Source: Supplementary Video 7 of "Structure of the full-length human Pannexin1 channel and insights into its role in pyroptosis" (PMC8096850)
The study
The authors model the structure of PANX1, a large-pore channel that lets ATP out of cells, and use human macrophages derived from the THP-1 monocyte line to study what the channel does when these cells meet immune stimuli.

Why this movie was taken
It is one of three movies (7-9) of macrophages carrying a second PANX1 shRNA (shRNA-2, knock-down) and fed E. coli bioparticles; movies 1-3 show scrambled-shRNA controls and 4-6 a first PANX1 shRNA. THP-1 cells were turned into macrophages with PMA for two days, then given opsonised pHrodo Red E. coli bioparticles (red; this dye is brighter in acidic surroundings). Single panel, transmitted light (phase contrast) with red fluorescence, IncuCyte S3, 10x objective. The legend says imaging began 10 h after phagocytosis, hourly for 3 days; the printed clock runs from 0d 0h 0m to 2d 23h 30m. No scale bar seen. Unsure: whether R848 was also added; the file is matched to its legend by number only.

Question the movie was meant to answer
What happens to PANX1 knock-down macrophages, in shape, contents and survival, over three days after taking up bacterial particles?

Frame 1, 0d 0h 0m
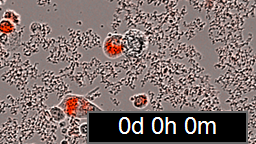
These are THP-1-derived macrophages, matured with PMA and depleted of PANX1 by shRNA-2, several hours into handling a meal of killed, opsonised E. coli. Macrophages normally bind opsonised particles through Fc or complement receptors, enclose them in phagosomes, then acidify these with the V-ATPase and fuse them with lysosomes for digestion. pHrodo brightens in acid, so it marks cargo that has reached such compartments. The grains carpeting the dish are probably uneaten bioparticles, nearly dark because the medium is near neutral. PANX1 normally lets ATP out of the cell; in other work that ATP acts on purinergic receptors, and caspase cleavage opens the channel during apoptosis. The movie asks how macrophages short of this channel fare with their cargo over three days.

Uptake and acidification have already happened: a broad, spread macrophage holds pHrodo in two clumps, and several rounder cells are also loaded. The large granular cell touching a loaded one has almost no signal, so it has either eaten little or failed to keep its cargo acidic. A small, round loaded cell bears a bud that could be a bleb of early death or just an attached particle. One frame cannot decide, nor isolate PANX1's effect without the scrambled controls.

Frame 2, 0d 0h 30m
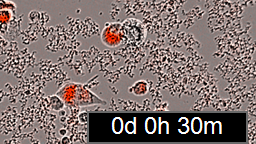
The macrophages stay put and hold their acidified cargo, as expected this long after uptake, when digestion takes hours. The whole field has shifted together with its carpet of grains, so this is stage drift, not migration. The spread macrophage remains attached and elongated, with pHrodo in the same two clumps; its tapering end was hidden before, so it cannot count as new growth. The loaded cell of the touching pair stays bright and its granular partner nearly dark, so no sign of cargo passing between them.

The small round cell changes most. It has edged up against the neighbouring grains, while its bud persists on what now looks like a narrow neck and its pHrodo sits less at the rim. Blebs in other cells usually swell and retract within minutes, so a bud lasting across both frames slightly favours a stable protrusion or attached particle. Half-hour sampling could still miss blebbing, and its retained pHrodo does not prove it is alive.

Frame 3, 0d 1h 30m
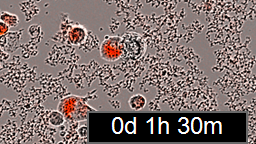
The macrophages still hold acidified cargo, and some are clearly mobile. Taking the further stage shift into account, a round, pHrodo-loaded cell now sits on a clump of grains where there was no cell an hour earlier. No visible loaded cell has gone missing, so it probably came from beyond the field, crawling or drifting in. Grains have also appeared on its far side, on previously bare ground, so it probably dragged them along or pushed them. Its bright phase rim suggests a rounded, weakly spread cell, and its pHrodo was acquired before arrival.

The small round cell has pulled back from the neighbouring grains and its bud is gone, which weakens the earlier preference for a stable protrusion. It may have retracted or shed the bud, or lost an attached particle; there is no sign of rupture.

The spread macrophage's outer corner has rounded, though its pHrodo clumps persist. The touching pair remains unequally loaded.

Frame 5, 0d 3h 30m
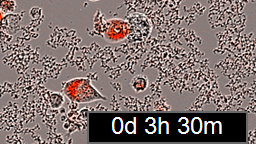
The wandering macrophage has reached the touching pair, carrying bioparticles with it. By 2h 30m it sat against the pair's loaded member, and the ground where it had rested was cleared of grains. This strengthens the earlier guess that it drags particles along, probably through receptor-bound opsonin.

An hour later it is no longer visible there, but its grain clump remains against the loaded cell, which is slightly broader and now contains a refractile ring surrounded by pHrodo. The loaded cell may have engulfed it, or the two may have fused, but neither act is visible. A simpler possibility is that it dropped its grains and crawled away: a bright cell edge now shows at the nearby field boundary. The ring could then be a vacuole. The granular partner is still nearly dark, so no cargo transfer is evident.

In the small round cell, pHrodo has drawn into a compact mass inside an uneven rim, which may be early death or rearranged phagosomes. The spread macrophage keeps its cargo and its tapering process, now uncovered by stage drift.

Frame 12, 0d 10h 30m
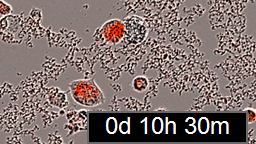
The macrophages keep moving, changing shape and clearing particles, with no loaded cell rupturing. An hour after the wanderer vanished, a pHrodo-loaded, tapered cell appeared on bare ground beyond the pair. By 5h 30m it had reached the grain cluster further along, and by 6h 30m it had left the field and the nearby grains had been rearranged into a chain. It is probably the same cell, which favours departure over engulfment. The pair's refractile ring also disappeared without residue, fitting a transient vacuole.

The spread macrophage drew in its tapering process by about 7h 30m, keeping fine strands. Its two pHrodo clumps dispersed into many spots, probably through phagosome transport or fragmentation, though rounding also redistributes cargo.

The pair's loaded cell kept its grain clump until 9h 30m; an hour later the clump is mostly gone and the cell broader, suggesting engulfment. Its partner stays nearly dark.

The small round cell repeatedly changed outline yet kept an intact rim and pHrodo, weakening the early-death reading.

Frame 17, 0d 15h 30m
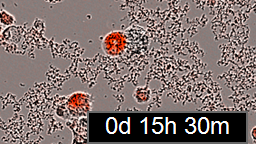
The two large loaded macrophages are still reshaping without rupturing. The once-spread cell shifts about half its width onto the neighbouring grain clump, and fine strands stretch from its opposite edge, clearest at 14h 30m. These are probably retraction fibres, left where adhesions hold as actomyosin pulls the rear in. Its pHrodo gathers away from the clump side, where a round body that has lain beside it since the first frame regains a bright rim at 14h 30m. That body has kept its place among the grains while the macrophage came to it, so it is a separate cell or remnant, not a bulge or vacuole, and the macrophage is touching rather than engulfing it.

The pair's loaded cell rounds up by 13h 30m, its pale outer margin shrinks, and pHrodo then fills nearly all of it. Newly eaten grains acidifying would explain this and support engulfment, but so would retraction of a thin, cargo-poor margin. A pale central spot returns, consistent with another vacuole. Its partner stays unlabelled.

From 12h 30m the small round cell's smooth rim becomes lumpy and its pHrodo patchier. This reopens the question of decline, though attached grains could look similar.

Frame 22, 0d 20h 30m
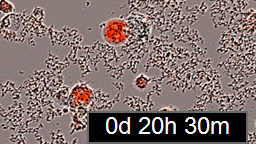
The loaded macrophages still contract and spread without rupturing. The once-spread cell swings its long axis, tapers upward by 18h 30m, then rounds and shifts away from the neighbouring round body an hour later, probably by cycles of actin protrusion and actomyosin contraction. That body stays behind and pales into the grains, so the contact did not end in engulfment. By 20h 30m the macrophage has edged partly back, and grains lie on its opposite flank where ground was bare, probably dragged or released by it.

The pair's loaded cell loses its central pale spot after 17h 30m, then broadens against its partner, which remains nearly unlabelled, so still no cargo transfer shows.

The small round cell regains a smoother outline at 16h 30m, arguing against steady decline. It ends smaller, darker and pointed, perhaps only another contraction.

A further pHrodo-loaded cell is uncovered beside the clock label at 18h 30m by stage drift. Its rim was already visible at the same place among the grains at 11h 30m, so it is a resident that has kept its cargo, not a newcomer.

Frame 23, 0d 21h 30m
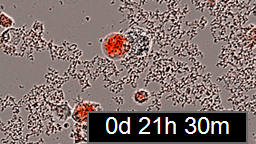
The macrophages keep adjusting their shape and hold on to their acidified cargo; most of this hour's displacement is stage drift. The pair's loaded cell keeps a smooth, intact rim, but its pHrodo has drawn inward, so a pale, cargo-poor margin is again visible on its free side. That is probably a thin skirt of cytoplasm spreading at the edge while phagolysosomes gather centrally, as dynein-driven transport does in other macrophages. Some pHrodo spots lie along the contact with the partner, but they were there an hour ago and the partner's body is still nearly dark, so they more likely mark overlap than transfer.

The small cell has lost its points and is round and smooth-rimmed again with pHrodo inside, supporting the reading that its pointed shape was a passing contraction. The once-spread macrophage moves slightly further from the pale round body, which stays behind as a granular patch, again favouring a separate object. Fine strands persist on its upper edge, though the clock label hides part of it.

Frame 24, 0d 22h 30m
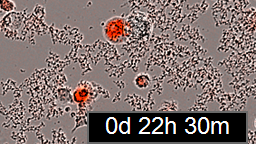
The once-spread macrophage gathers its cargo while its edge reaches outward. Its pHrodo, spread across a broad body an hour ago, is packed into a smaller, intense core with a dark ring inside. A granular, faintly outlined fringe extends toward the small cell, onto ground that was partly bare. Central gathering of phagolysosomes with a thin margin spreading over or pulling in grains would explain this, but so would contraction that leaves attached grains behind. The brighter core probably reflects crowding or thickness, not necessarily greater acidity, and the ring could be a vacuole or a thick, rounded centre. The pale body stays beside it, again behaving as a separate object.

In the pair's loaded cell, pHrodo extends back toward the free edge, so last hour's inward shift was transient. A sharper dark seam now divides its main cargo from the spots at the contact, whose ownership is less clear than I suggested; the partner's body remains nearly dark. The small cell stays round, with an intact rim and central pHrodo.

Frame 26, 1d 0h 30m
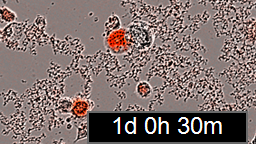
The once-spread macrophage pulls itself together, and a new, scarcely labelled arrival reaches the pair. The macrophage's granular fringe and the strand beneath it are gone by 23h 30m, when a faint, thin-edged bulge arches over bare ground on its upper side. An hour later that has withdrawn too, probably by actomyosin contraction. The grain chain on its free side has left its former ground, so the cell has gathered or dragged grains, though swallowing is not visible. Its core ring is lost and pHrodo is dimmer among dark granules, which fits cargo spreading out, but reduced acidity or focus remain possible. The pale neighbour is now a bright-rimmed granular body, looking more like an unlabelled cell.

The arrival, a grain-filled, partly bright-rimmed body, enters at 23h 30m and then closes on the loaded cell faster than drift explains. It is probably a macrophage carrying particles, though a clump being reeled in is possible. The pair stays unequally loaded, and the small cell remains intact.

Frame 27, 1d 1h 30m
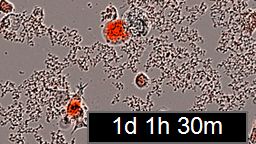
The once-spread macrophage becomes the active cell of this hour, changing from a rounded body to an elongated one with pointed processes at both ends. After allowing for stage drift, it has moved about half its width toward a spiky, unlabelled body that stayed almost in place, and the two now touch, so the lower spikes may belong to that neighbour. The upper spikes are new. The strand of grains that bordered the bare patch above has gone, so the macrophage probably hooked it with actin-based protrusions and reeled it in; swallowing is not visible. Its pHrodo remains concentrated around dark central granules, arguing against cargo loss. A faint round outline beside it may be the pale neighbour, displaced.

The arrival stays against the pair's loaded cell without being engulfed. The unlabelled partner looks flatter, with a weaker bright rim, probably from spreading, and remains dark. The small cell's outline is slightly more angular, but its pHrodo persists.

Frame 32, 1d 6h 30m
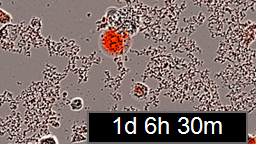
The once-spread macrophage crawls away, still loaded. By 2h 30m it has moved about a body length from its old site, and an hour later it is out of view. A pHrodo-bearing, spiky body at the field edge at 4h 30m may be the same cell. Left behind is a small unlabelled body, irregular at first, then round and bright-rimmed. It is probably the pale neighbour, though a piece shed by the macrophage is possible.

The pair's unlabelled partner pivots around its loaded companion toward the grain-carrying arrival, baring ground behind it. The arrival's bright rim is lost by 3h 30m, but its grain clump stays beside the partner through 6h 30m, so it was pressed against or partly covered rather than swallowed. The partner remains nearly dark. From 5h 30m a smooth, thin-edged pale bulge swells from it. Macrophages that die in the scrambled-control movies lose pHrodo, turn granular and raise similar bulges, so the partner may be dying or dead, and towed round by its companion rather than pivoting actively.

Grains beside the loaded cell disappear between 3h 30m and 4h 30m, probably gathered in, and its pHrodo stays bright inside a renewed pale margin. The small cell's rim turns lumpy and it broadens, but it keeps its cargo; spreading or attached grains could explain this.

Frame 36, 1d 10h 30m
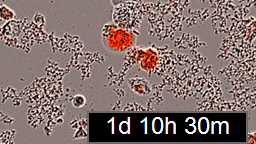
The knock-down macrophages remain motile and keep acidified cargo beyond a day, again without visible rupture of a loaded cell. A loaded cell enters at 8h 30m and probably is the one touching the pair's loaded member an hour later. By 10h 30m a loaded cell instead sits among grains on the member's opposite side. It may be the same visitor crawling past, or another cell seen earlier near the clock label; hourly frames cannot settle this. Arrival explains the extra cell better than division, which PMA-matured cells rarely attempt.

Another loaded macrophage spreads at the field's lower edge at 7h 30m, then leaves; nearby grains thin out, probably gathered or dragged off.

The small cell flattens into an oval with a thin margin, its pHrodo gathering to one side. This favours spreading over decline. The small unlabelled body stays round while its contents darken and smooth, perhaps a poorly attached or dying cell. The pair's partner stays nearly dark and its pale bulge is larger still at 9h 30m; a bulge that grows over hours without retracting suits a dying cell better than ordinary blebbing.

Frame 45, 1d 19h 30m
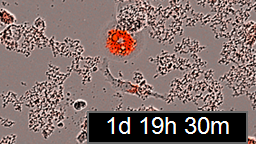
The small pHrodo-bearing macrophage polarises into a spindle, so it is alive and the earlier suspicion of decline no longer holds. By 13h 30m it pushes out a flat, fan-like margin; from 15h 30m this draws into a long process while a finer one extends from the opposite end, probably actin-driven protrusion stabilised by microtubules and adhesions. Its modest cargo stays near the middle, beside attached grains.

The pair's loaded cell begins to fill with distinct vacuoles. Its pHrodo-filled area grows by roughly 30%, and round compartments stand out from the mass: a very bright one near the free margin, present at every frame from 11h 30m, and a dark-ringed one on the other side, clear by 19h 30m. These are probably phagolysosomes enlarging by fusion or swelling. It also loses its side clump and spreads a wide, thin skirt. Its pale centre, persistent from 13h 30m, could be the nucleus or the organelle centre. The partner remains nearly dark.

The loaded visitor leaves by 11h 30m, when a loaded cell appears beyond the small one, and probably the same cell is at the field's far side at 13h 30m; bare ground where it sat suggests that it gathered or dragged grains away. The small unlabelled body becomes oval with two-lobed contents by 19h 30m; deformation, death or division all remain possible.

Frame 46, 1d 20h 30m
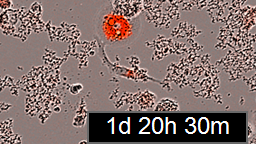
The small macrophage commits further to its spindle shape, lengthening mostly at one end. Beyond what stage drift explains, its upper process now reaches alongside the thin skirt of the pair's loaded cell, while its body and opposite tip barely advance. One-sided growth with a fixed rear suggests actin-driven extension stabilised by microtubules and anchored by adhesions, rather than whole-cell crawling. Whether the process touches or slips under the skirt cannot be resolved. Its modest pHrodo stays mid-body beside the attached grains.

The loaded cell is steady: its skirt persists, and a round pHrodo-filled compartment and a very bright spot keep their places, so its phagolysosomes rearrange little this hour and remain acidified. The pale centre also stays put, still favouring the nucleus over a transient vacuole.

The small unlabelled body becomes more pointed on one side and its dark contents change shape, but it has not split, so division gains no support. The weakly labelled, grain-filled bodies near the clock are mainly uncovered by drift, not new arrivals.

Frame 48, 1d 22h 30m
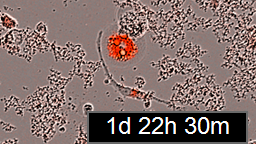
The small macrophage keeps elongating from a fixed body. After the large stage shift is discounted, its cargo and body stay put, while the upper process gains about the width of its neighbour's whole cargo mass over two hours, roughly 40% of it in the first hour and 60% in the second, so growth speeds up rather than stalls. It curves along the loaded neighbour's thin skirt and now passes the cargo-filled centre, so it probably follows the margin rather than slipping far beneath. Sustained growth with a thin tip fits actin protrusion backed by microtubules. The lower process briefly shows a flared tip among the grains at 21h 30m; the clock label then hides its end.

The loaded cell stays intact. Its very bright spot is now a larger, dark-ringed compartment, perhaps a phagolysosome enlarging by fusion, though focus could contribute. Its unlabelled partner, more fully exposed, has a thin-edged pale margin, which may be its own skirt or what is left of its earlier bulge, and remains nearly dark.

The small unlabelled body balloons a smooth, pale bulge at 21h 30m. An hour later it is round, shifted slightly, with no visible bulge. That favours blebbing, possibly in a dying cell, over division, but the label crowds its lower edge.

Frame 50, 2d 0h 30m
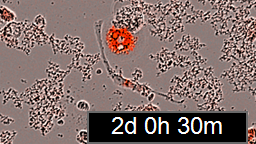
The small macrophage shifts from pure elongation to moving its contents forward. Relative to a grain clump beside it that keeps pace with stage drift, its pHrodo cargo and a clear oval, probably the nucleus, slide toward the upper process. A rimmed particle near the rear ends up closer to the lower process. This probably reflects actomyosin and microtubules pulling the nucleus and phagolysosomes into the extended front, replacing the fixed body of the last notes.

The upper process gains only a little length, all of it by 23h 30m, but thickens, and its tip splays into a flat, fan-like end by 2d 0h 30m, resembling a lamellipodium exploring for adhesion. The lower process ends in a hook, but it was partly obscured before, so growth there is unproven.

The loaded neighbour stays put with its skirt. Its bright compartment is wider and still dark-ringed at 23h 30m, continuing its growth, then looks irregular and ringless in the last frame alone; one such frame could be deformation or focus and does not show that the compartment has gone. The small unlabelled body is oval with banded contents but still undivided. The loaded cells beside the clock label are mostly uncovered by drift.

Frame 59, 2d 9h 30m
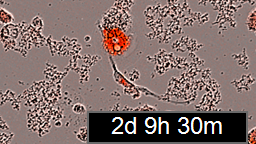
The small macrophage carries its cargo a little further forward, then settles into a stretched, anchored shape. With stage drift discounted, its pHrodo advances until 2h 30m by about a quarter of the width of its neighbour's cargo mass, pauses, and by 9h 30m is edging back, while the attached grains draw in against its body. Its upper process swings toward the loaded neighbour; by 9h 30m it has slipped beneath that cell's edge, and its tip shows again on the far side beside the partner, so it has not retracted. Its lower process lengthens along the grain clump until about 7h 30m, then reaches less far.

The clump is itself split by 9h 30m, and much of the grain carpet further out has vanished since 7h 30m. A loaded macrophage now sits at that field edge and probably gathered or dragged the grains away, though some may have floated off.

The loaded neighbour's bright compartment regained its dark ring by 1h 30m and the ring then widens by about a quarter, so this is a lasting vacuole or phagolysosome that is still growing. Its partner narrows, losing its free margin, and stays nearly dark. The small unlabelled body remains undivided.

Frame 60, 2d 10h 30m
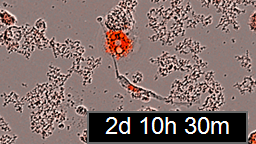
The small macrophage reverses the earlier forward shift of its contents. Relative to the grains around it, its pHrodo cargo slides toward the lower process by about a quarter of the width of its neighbour's cargo mass in this hour, the clear oval (still probably the nucleus) follows a shorter distance, and the attached grains move the same way. The upper process now meets the body at a sharp corner and looks thin and taut; it runs beneath the loaded cell's edge and its far end still shows beside the partner. The lower process thickens near the body. This probably reflects a change of polarity: actomyosin contraction and microtubule motors draw material toward the lower end, leaving the upper process as an anchored tail. Its far lower segment along the grain clump fades rather than advances, so net migration is not shown.

The loaded neighbour stays in place with its skirt, pale centre and large ringed compartment. Its pHrodo looks patchier among dark granules, suggesting rearranged phagolysosomes, though focus could contribute. The unlabelled partner rounds up. A small rimmed body lies at the far end of the upper process, probably a loose particle, since similar ones lay nearby before.

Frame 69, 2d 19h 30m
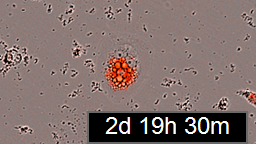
The macrophages have been sorted by how firmly they hold the dish. Between 11h 30m and 12h 30m most of the grain carpet vanishes, cover falling from about 57% to 21% of the field, far too fast and widely for phagocytosis. The grains are swept or scattered in the same hour in the scrambled-control movies too, so a plate-wide fluid disturbance, such as handling or a medium change, is the likeliest cause. The small macrophage's taut process still runs from the large cell at 12h 30m, so that cell withstood it at first, its body hidden by the clock; the process is gone by 13h 30m. The unlabelled partner went at once, so it was loosely held, as a dead cell or a grain clump would be.

The loaded macrophage stayed, probably because integrin adhesions anchor its broad skirt, and a ringed body further off also held. Its round pHrodo-filled compartments remain bright, with one large compartment edging inward after 15h 30m. A pale, cargo-poor lobe is now exposed on the partner's former side, and from about 14h 30m a smooth, clear oval shows in it. That oval is the likelier nucleus, so the pale spot amid the cargo may instead be a vacuole or the organelle centre where vesicles gather.

From 15h 30m a process-bearing, modestly loaded macrophage crawls past the clock and toward the field edge. It could be the small one, but the gap prevents identification.

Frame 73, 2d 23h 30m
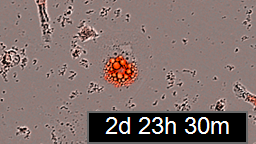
The large macrophage ends the movie anchored and apparently intact, filled with round compartments of acidified cargo. Its thin skirt persists while one pHrodo-filled compartment beside the cargo-poor lobe gradually outgrows its neighbours, most clearly by 22h 30m. Phagolysosome fusion or swelling would explain that; no fusion is caught. The smooth, clear oval in that lobe becomes more compact and angular but stays in place, still the likelier nucleus, although a large clear vacuole cannot be excluded.

Other macrophages remain motile. From 20h 30m a process enters from the field edge, advancing quickly until 22h 30m, then slowing; its flat tip suggests actin-driven protrusion. A weakly labelled granular body enters elsewhere and is probably the angular cell beside the skirt an hour later. A loaded cell also reappears where the previous one left, its identity unproven.

Survival and cargo retention for three days are therefore possible after PANX1 knock-down. In the paper's scrambled-control movies the large loaded macrophages lose their pHrodo and collapse within the first day, so the difference is in the direction expected if PANX1 promotes death after such a meal, though each movie holds only a few cells.

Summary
Macrophages take opsonised bacteria into phagosomes, then acidify and fuse these with lysosomes; pHrodo reports the acidity. At 0d 0h these PANX1-depleted cells already held acidified cargo. Over the first day, loaded cells rounded, spread, crawled and probably dragged bioparticles. The once-spread macrophage dispersed and regathered its cargo, grew spikes at 1d 1h 30m and left the field by about 1d 3h 30m. The small round cell, briefly suspected of dying, flattened from about 1d 10h 30m and became a long spindle by 1d 22h 30m, its contents sliding forward until 2d 2h 30m and back from about 2d 9h 30m. The large loaded cell spread a thin skirt during day two and, from about 1d 11h 30m, developed round pHrodo-filled compartments that kept growing. Its unlabelled partner raised a pale bulge from 1d 5h 30m and may have been dying. Between 2d 11h 30m and 2d 12h 30m most bioparticles and the partner vanished, probably through a plate-wide fluid disturbance, since grains moved in the same hour in the control movies; the spindle's process was still visible at 2d 12h 30m and gone an hour later. The large cell stayed anchored, and by 2d 23h 30m was filled with round compartments beside a clear oval, probably the nucleus.

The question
Knock-down macrophages can persist: one kept acidified cargo for three days and filled with enlarging vacuoles (1d 11h 30m to 2d 23h 30m), another went from round to spindle-shaped (1d 22h 30m), and no loaded cell was seen to rupture. This matches the authors' legend, which describes this group as persisting with growing vacuoles. In the three scrambled-control movies the large loaded macrophages lost most of their pHrodo between about 0d 6h and 0d 16h and collapsed into granular remains, some with pale bulges; here the loaded area stayed about level, and both other shRNA-2 movies also kept loaded, vacuole-filled cells. The contrast fits PANX1 promoting death after this meal. It is not a survival rate: few cells are visible, several come and go, no death marker is described, and two unlabelled bodies here that raised pale bulges may have been dying. Counts across wells, the other shRNA and confirmation of knock-down are needed.

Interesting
First, the large cell's bright compartment widens about 1.6-fold between 1d 14h and 2d 9h, while more round compartments become distinguishable and others grow by 2d 23h 30m. In other work, fusion outpacing fission makes lysosomes larger and fewer (PMC8610251); here compartments do not look fewer, so osmotic swelling or slow digestion may contribute. Dying cells without PANX1 hold their ATP longer (PMC7556867), which could keep the proton pump running; this link is a guess. I am confident of the enlargement, not its cause. LAMP1 and fluid-phase tracer imaging, ratiometric pH and an ATP sensor against scrambled controls would test it.

Second, a round cell with modest cargo polarised after more than a day, extending a process along its neighbour's margin and then beneath its edge, before reversing its contents' movement. The shape change is clear; guidance by the neighbour is speculative. Actin, tubulin and nuclear labels, with sparse versus paired plating, would separate contact guidance from chance.

Third, many bioparticles stayed nearly dark near macrophages, while some clumps seemed to be dragged or gathered. Binding may exceed engulfment, perhaps because cells are full or clumps too large. I am moderately sure about dragging, unsure why. A second, pH-insensitive label, outside-only antibody staining and varied particle dose would distinguish bound from swallowed particles.

